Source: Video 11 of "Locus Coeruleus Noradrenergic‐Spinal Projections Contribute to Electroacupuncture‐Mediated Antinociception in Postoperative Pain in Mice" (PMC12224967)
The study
The authors make a plantar incision (PI) in the left hindpaw of adult mice, apply electroacupuncture (EA) at the ST36 acupoint, and test whether noradrenergic neurons of the locus coeruleus and their spinal projections have a role in its effect on pain.

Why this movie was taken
It belongs to a set (Videos 9-11) of in vivo miniscope GRIN-lens recordings of the lumbar spinal dorsal horn in control, PI and PI plus EA mice. By order this is probably PI plus EA, but no label confirms the condition. Excitatory neurons express GCaMP6s under CaMKII (brighter when calcium rises); pinch is applied to the skin receptive field of the hindpaw. Screen recording of the software: left, 'Motion Corrected' greyscale image; right, 'DFF', the relative fluorescence change, with small orange marks; below, 'Manual ROIs' traces of three regions on a time axis of about 300 s. Playback is faster than real time. No scale bar; pinch times are not marked.

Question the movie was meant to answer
How does calcium in individual dorsal horn neurons behave during the recording, in which cells and when?

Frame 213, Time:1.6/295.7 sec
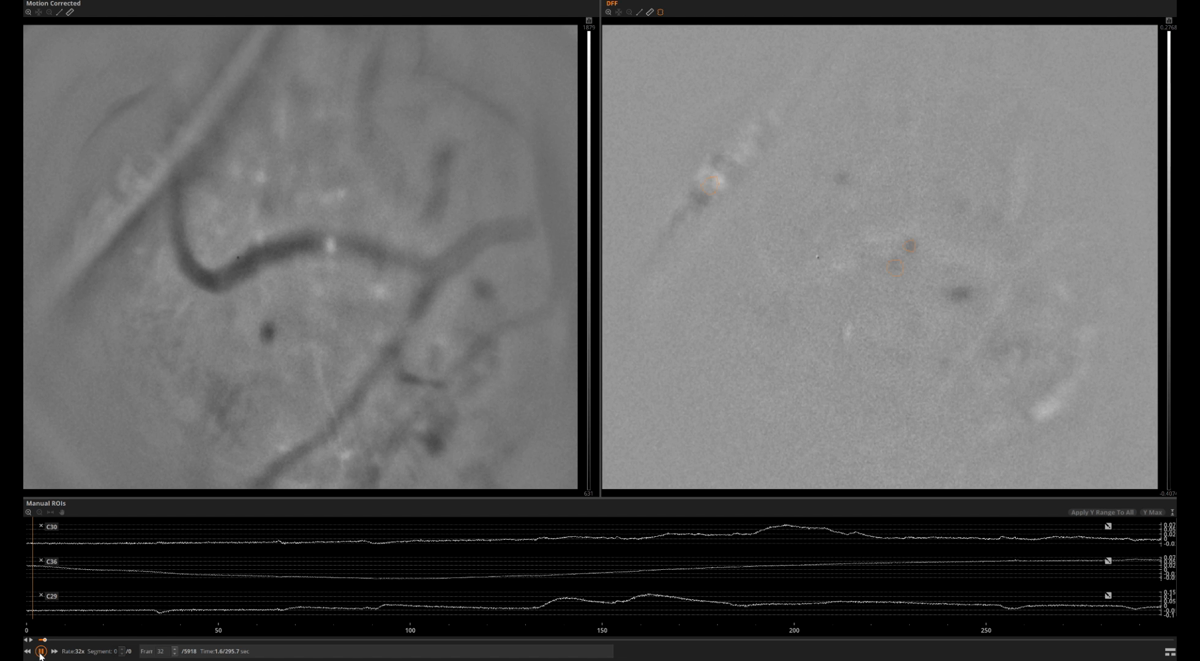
The tissue is the superficial dorsal horn of a living mouse, where nociceptive afferents from the hindpaw contact local neurons that process and relay the signal. The opening card says the movie shows calcium transients induced by pinch after EA at ST36, so EA is confirmed; it does not mention the incision. GCaMP6s is expressed under CaMKII to favour excitatory neurons, so a volley of spikes or strong synaptic drive should brighten a cell within a fraction of a second and fade over seconds. In rat dorsal horn, though, inhibitory neurons contain about as much CaMKIIα as excitatory ones (PMC5869946), so some labelled cells may be inhibitory. Inhibitory interneurons and descending fibres, including noradrenergic axons from the locus coeruleus, normally restrain this circuit.

The cord is perfused, with vessels dark because haemoglobin absorbs light. Small bright spots between and over them are probably GCaMP-filled cell bodies.

At 1.6 s the marked cells show no activation. The two central ones sit a few percent below reference; the third region lies on adjoining bright and dark patches beside a pale band, as displaced tissue would produce. The full-length traces show slow rises in C29 (about 133–180 s) and C30 (about 163–222 s), while C36 only drifts.

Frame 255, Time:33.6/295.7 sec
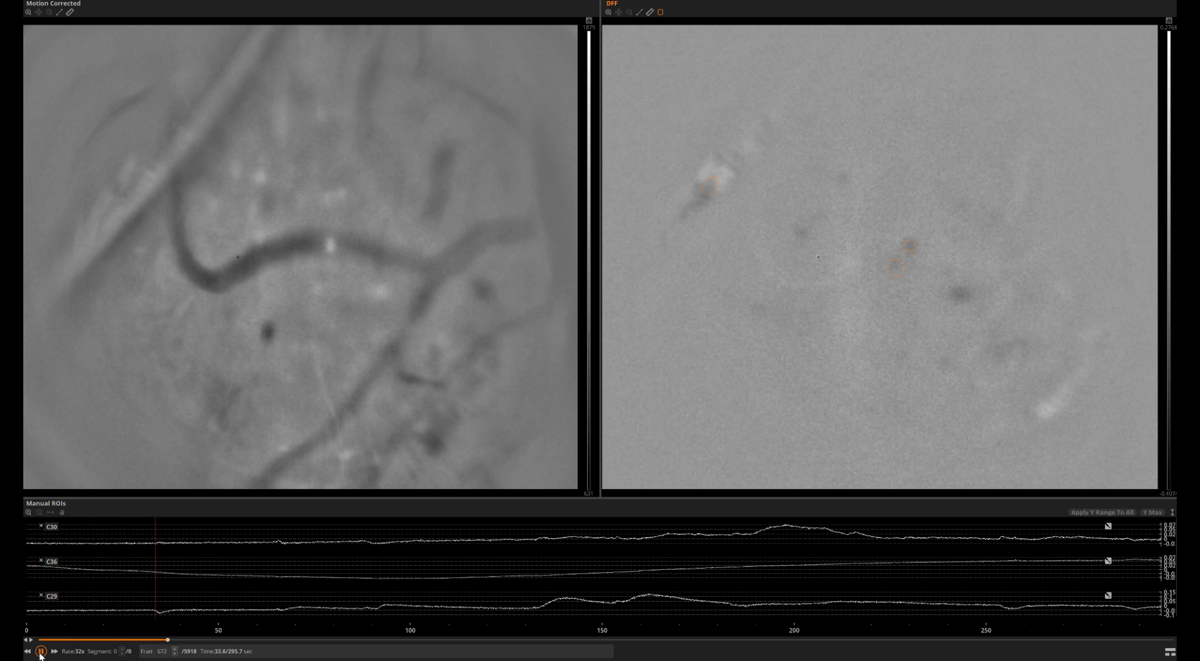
The marked neurons stay quiet for this half minute, and in its last moments a burst of input starts beside them. The cell overlying the curved vessel and its neighbour hold about 6% and 4% below reference, a steady low level, with C29 and C30 flat and C36 drifting down. By 33.6 s a long, faint band of diffuse GCaMP6s signal has appeared across the vessel, probably dendrites and axons of labelled neurons starting to fill with calcium.

C29 begins a small dip together with that band. Whole-field brightness stays constant here, so a broad background has probably been subtracted; a cell lying on an absorbing vessel then looks darker when the tissue around it glows. The dip is therefore poor evidence of inhibition.

The vessels change little. The curved vessel is at most 1–3% brighter than reference, and the small round vessel flickers by several percent between neighbouring frames, more like pulse, breathing or a tiny displacement than slow vasomotion. With no stimulus marks, the quiet period may simply be unstimulated baseline.

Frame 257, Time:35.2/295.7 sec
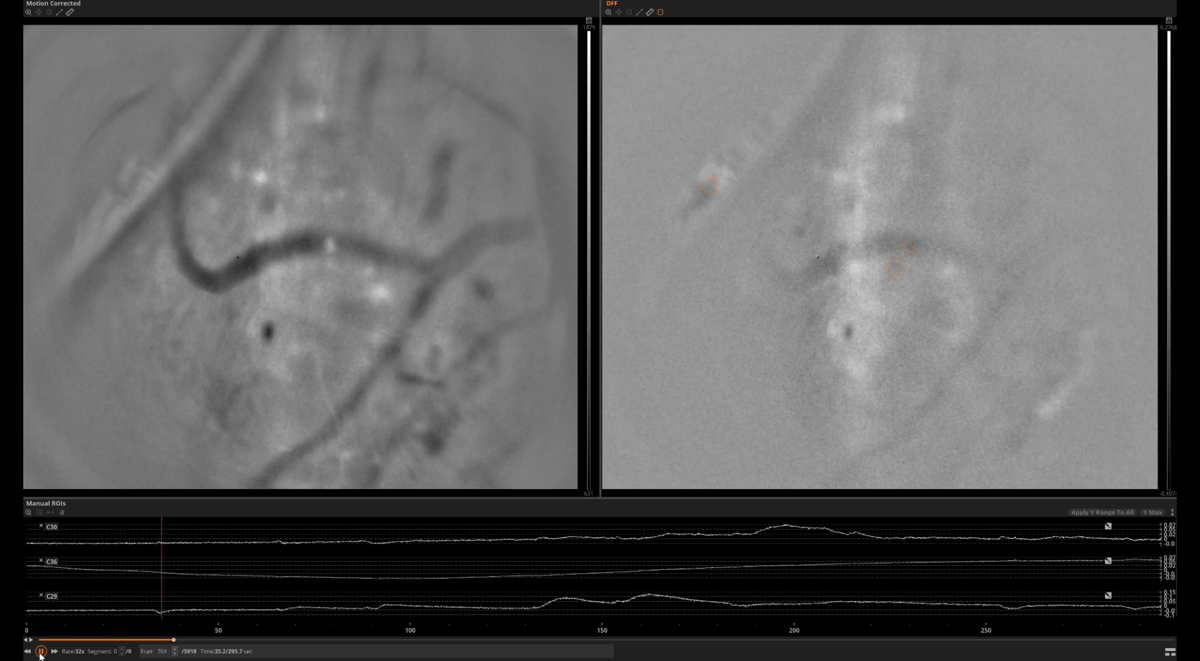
A strip of dorsal horn becomes active together here, outside the three marked regions. Within 1.6 s GCaMP6s signal rises along an elongated, patchy band and a fainter neighbouring arc, as expected of calcium entry during a burst of synaptic input. Several probable cell bodies brighten with it: a bright cell above the vessel's curve rises by about 13%, and the bright cell below the crossing vessel, until now clearly below reference, jumps by about 10%. The diffuse part probably combines dendrites and axons with out-of-focus cells.

The crossing vessel darkens beside the band, the small round vessel stands out dark inside it, and tissue flanking the band also dims. Active tissue that silhouettes absorbing vessels, with a broad background subtracted, would produce this; the vessels keep their positions, so no sideways shift is needed, although a small depth shift is not excluded.

The marked cell on the vessel lies within its darkening, which explains C29's dip, and its neighbour rises by only about 1%. Pinch, spontaneous input or the animal's own movement could have triggered the burst.

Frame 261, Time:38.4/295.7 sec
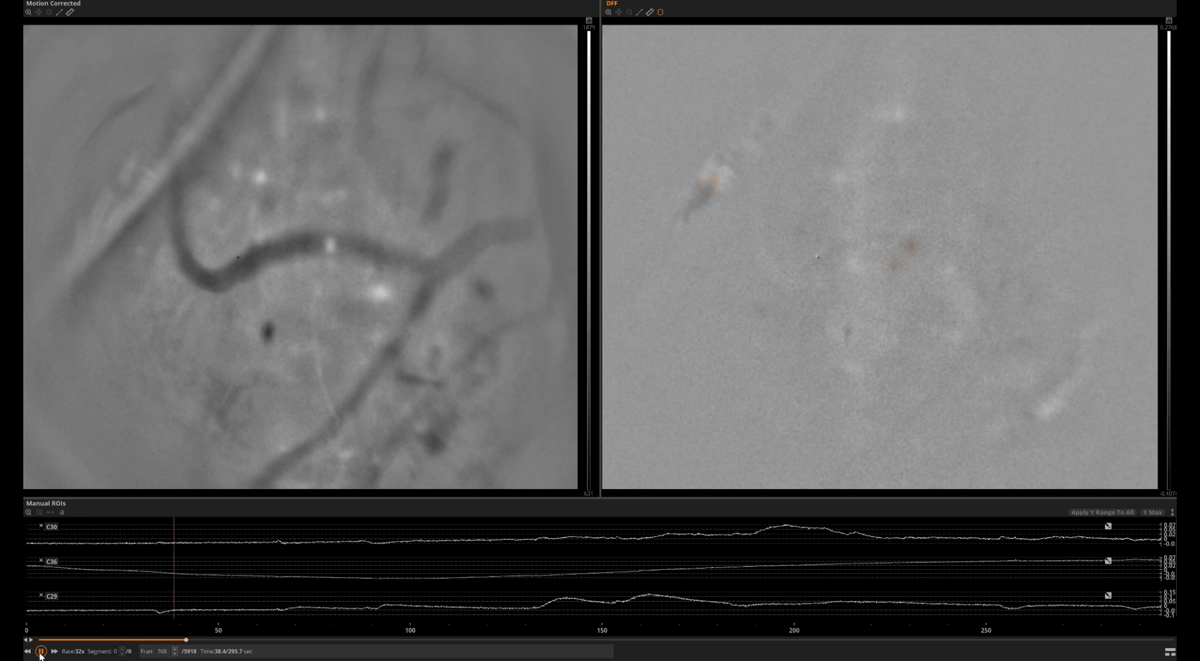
The diffuse part of the burst is ending while two cell bodies stay active. Within 3.2 s most of the GCaMP6s signal along the band is lost, leaving faint spots and a weak arc, fast enough for calcium being pumped out after a brief volley. The bright cell below the crossing vessel, in contrast, still holds almost all of its rise, and the cell above the vessel's curve keeps about half. Either they fire on after the shared input or their larger cell bodies clear calcium more slowly.

The crossing vessel's darkening disappears with the band. A blood-volume response to neural activity usually lags and outlasts it by seconds, whereas a vessel silhouetted by glowing tissue should recover exactly as the tissue dims, so the silhouette fits best. A brief depth shift could add to it but would not leave single cells bright.

The marked cell on the vessel remains low and its neighbour unchanged; C29 returns from its dip without overshoot. The marked cells therefore show no delayed response to this burst.

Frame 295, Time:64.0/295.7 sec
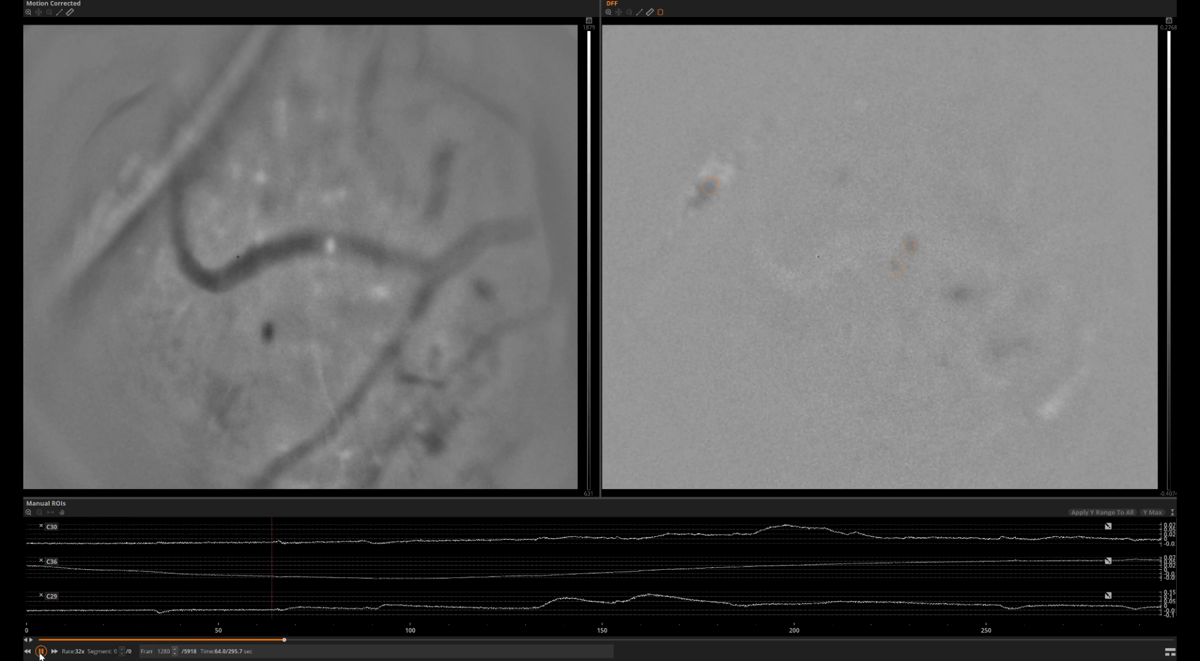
Two unmarked neurons slowly return to rest after the burst. The bright cell below the crossing vessel, which had jumped above reference with the strip, fades from about +2% at 38 s to −3% by 45 s and −5% by 48 s, then settles near −6%, close to its level before the burst. The bright cell above the vessel's curve follows a similar course, ending near −2% from a peak of 9%. The fall is thus recovery from an evoked calcium rise, not a new inhibition. Taking roughly ten seconds, it is slow for GCaMP6s after one brief volley, so a few late spikes or lingering synaptic drive probably prolonged it.

The curved vessel is slightly brighter than reference and the small round vessel flickers, both within the range seen before the burst, so altered blood volume or a drift in depth need not be invoked.

The marked central cells stay at their low resting level and neither C29 nor C30 rises. The third region keeps its paired bright and dark patches, consistent with displacement. No further burst is seen.

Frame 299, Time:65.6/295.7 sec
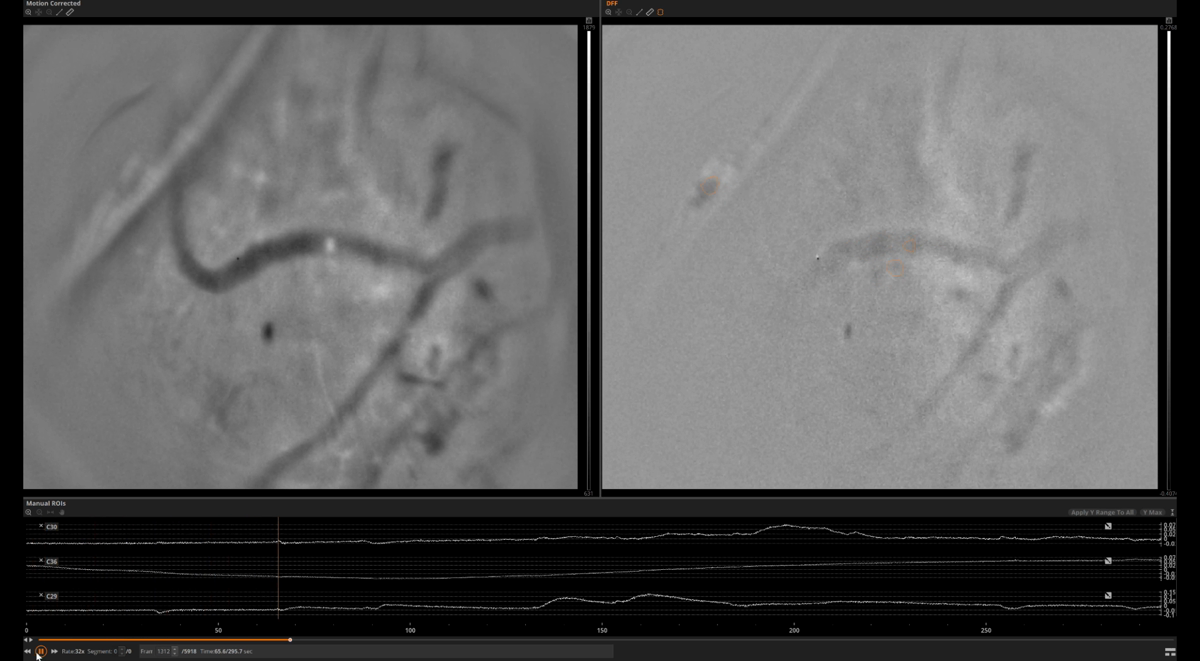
A second, broader episode sweeps the dorsal horn here, probably a synaptic volley filling the neuropil with calcium. Within 1.6 s GCaMP6s signal rises diffusely through tissue on both sides of the crossing vessel and around its branch point, without discrete cells standing out yet. Dendrites, axons and blurred light from deeper cells could all contribute. The zone lies nearer the branch point than the first strip.

The crossing vessel, its branches and the small round vessel all darken together, as at 35 s. Brightening of tissue beneath absorbing vessels, with the broad glow subtracted, would do this and would reach vessels beyond the brightest patch. The change is too abrupt for blood volume alone. A pale edge along the large vessel suggests that the cord may also have moved slightly, perhaps as the animal withdrew its paw, so part of the contrast may be movement.

The bright cell below the vessel rises only about as much as its surroundings, so it does not clearly join. The neighbour brightens by about 1%, a tiny blip in C30, and the cell on the vessel hardly changes. Pinch remains possible but unproven.

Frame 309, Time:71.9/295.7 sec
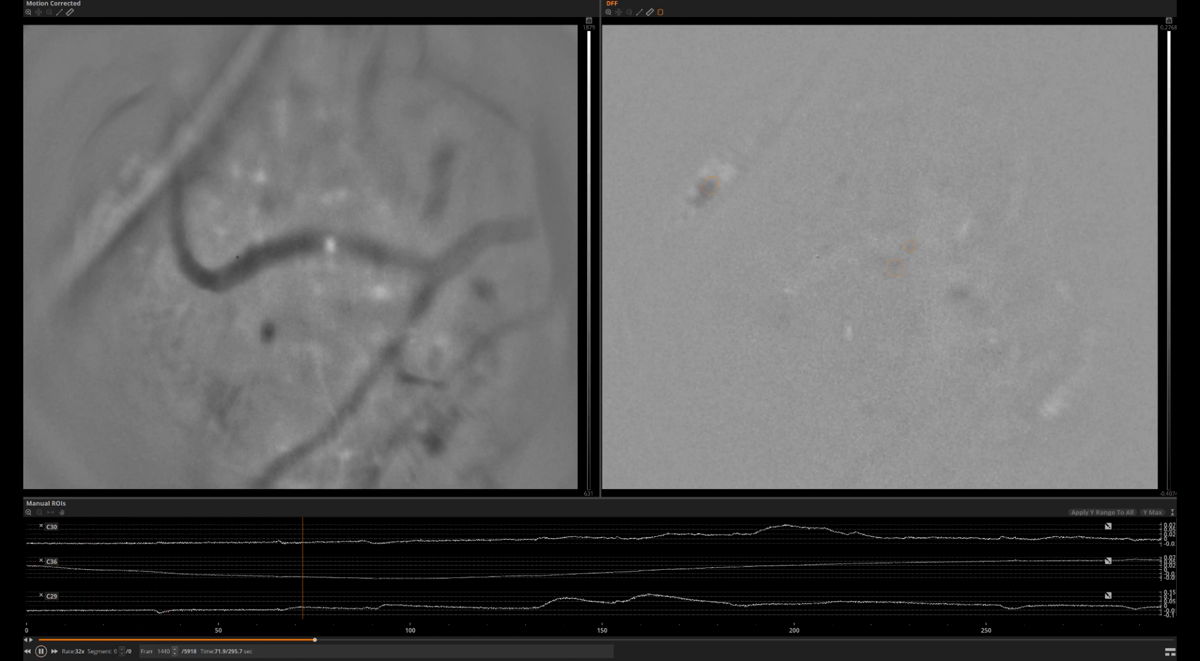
The second episode narrows into a strip of activity, switches off, and leaves a small response in one marked cell. By about 67 s the diffuse GCaMP6s rise concentrates in an elongated, patchy band near the vessel branch point, with compact spots rising by about 10%. Some lose half of this within 1–3 s, as expected if calcium clears after a short volley. The round vessel lies outside this band but lay inside the one at 35 s, so a different group of inputs is probably involved, perhaps serving other skin or muscle.

The marked cell on the crossing vessel brightens as the band fades, from about −5.6% at 67 s to −3% by 70 s, and C29 takes the same step. The vessel around it only returns to its earlier level, so this is probably a weak calcium rise delayed by two to three seconds, through polysynaptic drive or a few late spikes. The marked neighbour shows no transient.

The bright cell below the vessel rises and falls with its surroundings, so it cannot be said to respond separately. A pinch cannot be distinguished from movement-evoked input.

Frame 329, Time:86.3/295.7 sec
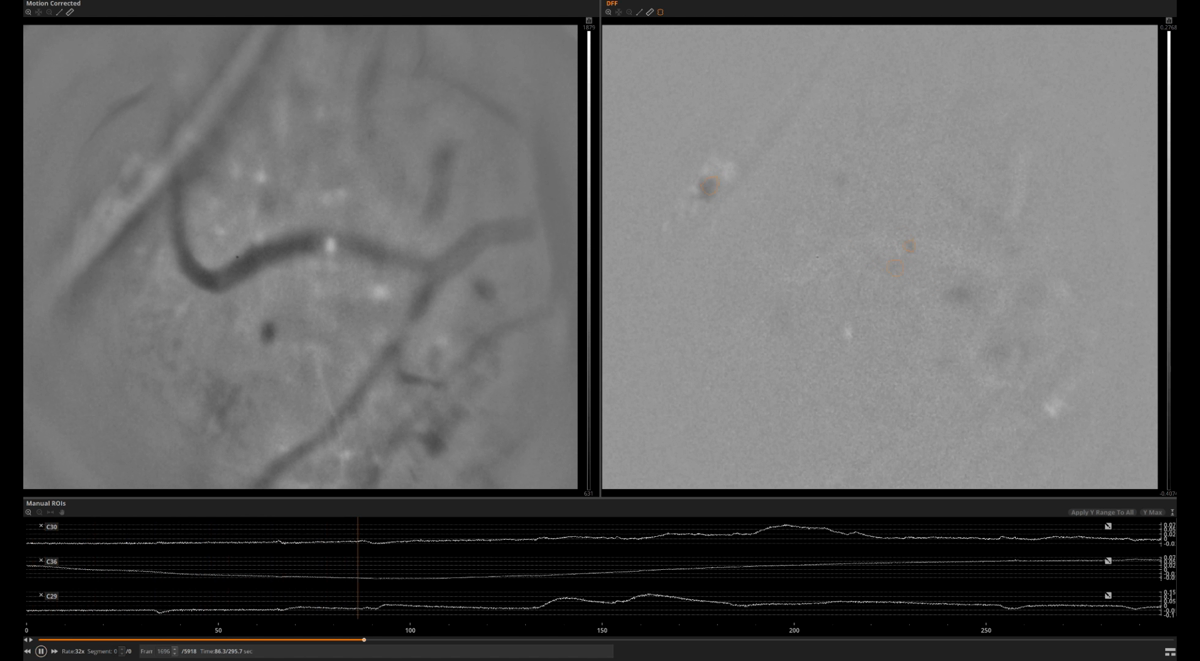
The dorsal horn returns to rest after the second episode, and the small response of the marked cell on the vessel fades with it. This cell holds its raised level of about −3% until about 79 s, then sinks to about −5% by 85 s, and C29 settles likewise. Unmarked spots still slightly bright at 71.9 s, including an elongated one above the crossing vessel, lose their GCaMP6s signal sooner, by about 75 s. The last calcium from the volley has therefore been cleared from most cells, while the marked cell probably kept a little synaptic drive or spiking for several seconds more. No new strip or group of cells lights up.

The vessels show no clear slow response. The crossing vessel returns to slightly above reference, the curved vessel stays close to it, and the small round vessel flickers between frames and happens to be bright near 85 s. Blood-volume change or a slow depth drift is therefore not demonstrated.

The bright cell below the vessel remains near its resting level, the marked neighbour and C30 stay essentially flat, and no pinch response is evident.

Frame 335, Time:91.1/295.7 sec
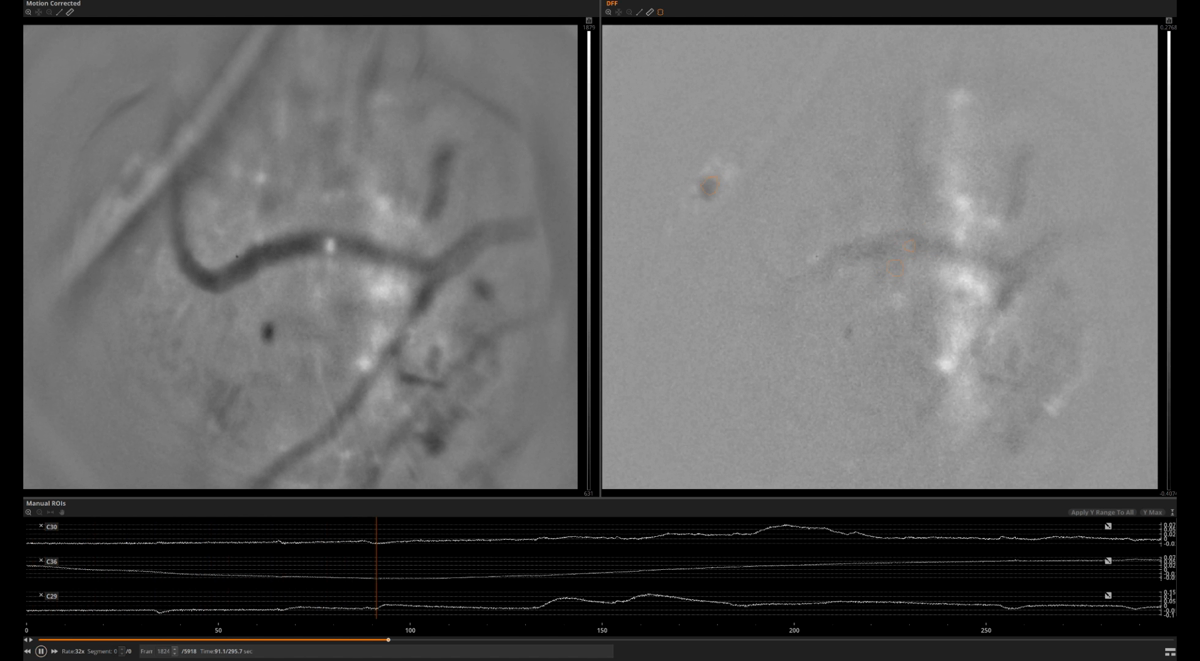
A third burst recruits neurons in a long, narrow strip of dorsal horn, and it engages cell bodies more clearly. The strip's GCaMP6s signal is first faint and diffuse near 90 s, then by 91.1 s strengthens into patches and compact spots on both sides of the crossing vessel, some about 15–18% above their level before the burst. Synaptic drive may load dendrites with calcium before some cells fire, though slow indicator rise could give the same order. The strip again lies near the branch point and overlaps the second burst's zone, so it may be one input territory. Mouse nociceptors of the MrgprD type form long, thin central arbors for dorsal paw and proximal limb but rounder ones for the plantar paw (PMC5648527), so a strip this long probably combines many afferents and local processes.

The bright cell below the vessel brightens only with its surroundings, whereas a cell just beside it, nearer the branch, responds strongly. The vessels darken where adjoining tissue glows, as in earlier bursts.

Both central marked cells lie outside the strip and have not risen by 91.1 s. Pinch is plausible but unproven.

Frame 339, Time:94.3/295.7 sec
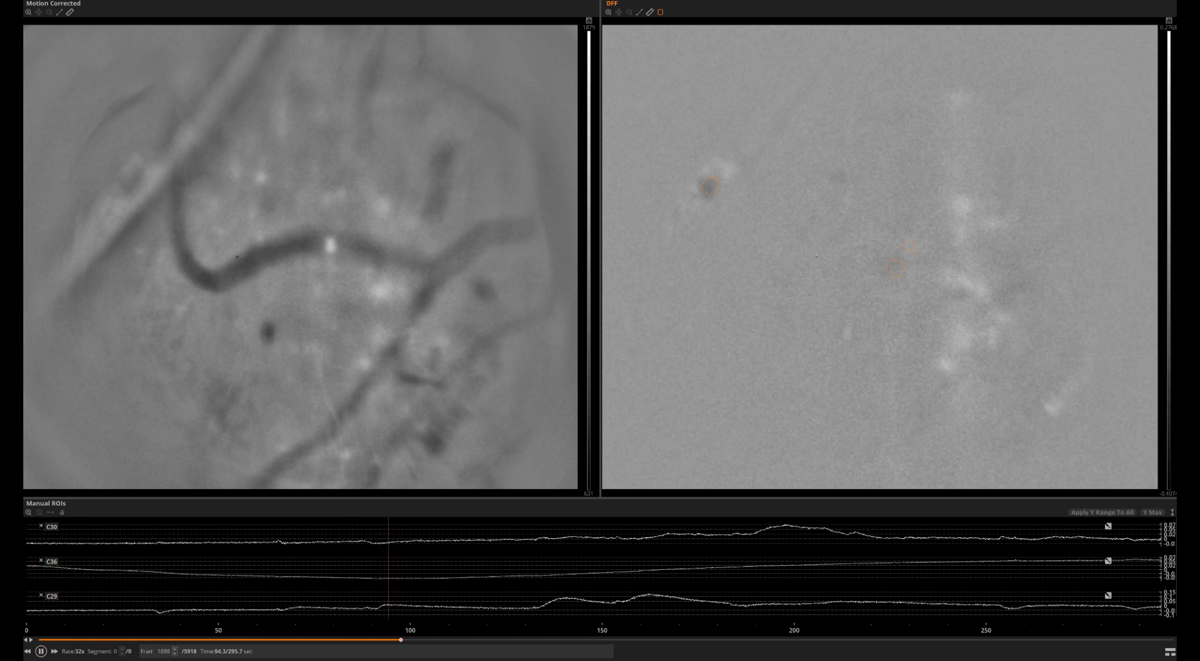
The third burst is winding down, calcium falls faster in the neuropil than in some cell bodies, and the marked cell on the vessel now responds. The diffuse GCaMP6s signal along the strip weakens by about 93 s and is nearly gone by 94.3 s, leaving compact patches above and below the crossing vessel with half-times of about 3–5 s. Neurons that fired may clear calcium more slowly because their cell bodies are large for their membrane area; a few late spikes could also sustain them. Deeper tissue may have added to the diffuse light.

The marked cell rises from about −4% at 91.1 s to reference level by 94.3 s, and C29 steps up with it. This is a little larger than its step after the second burst and again begins as the strip fades, so it is probably driven indirectly or by delayed spiking. The vessel loses its darkening over the same interval, but the cell ends well above its own level before the burst, so recovery of the vessel alone cannot explain it.

The marked neighbour does not rise. No pinch link is established.

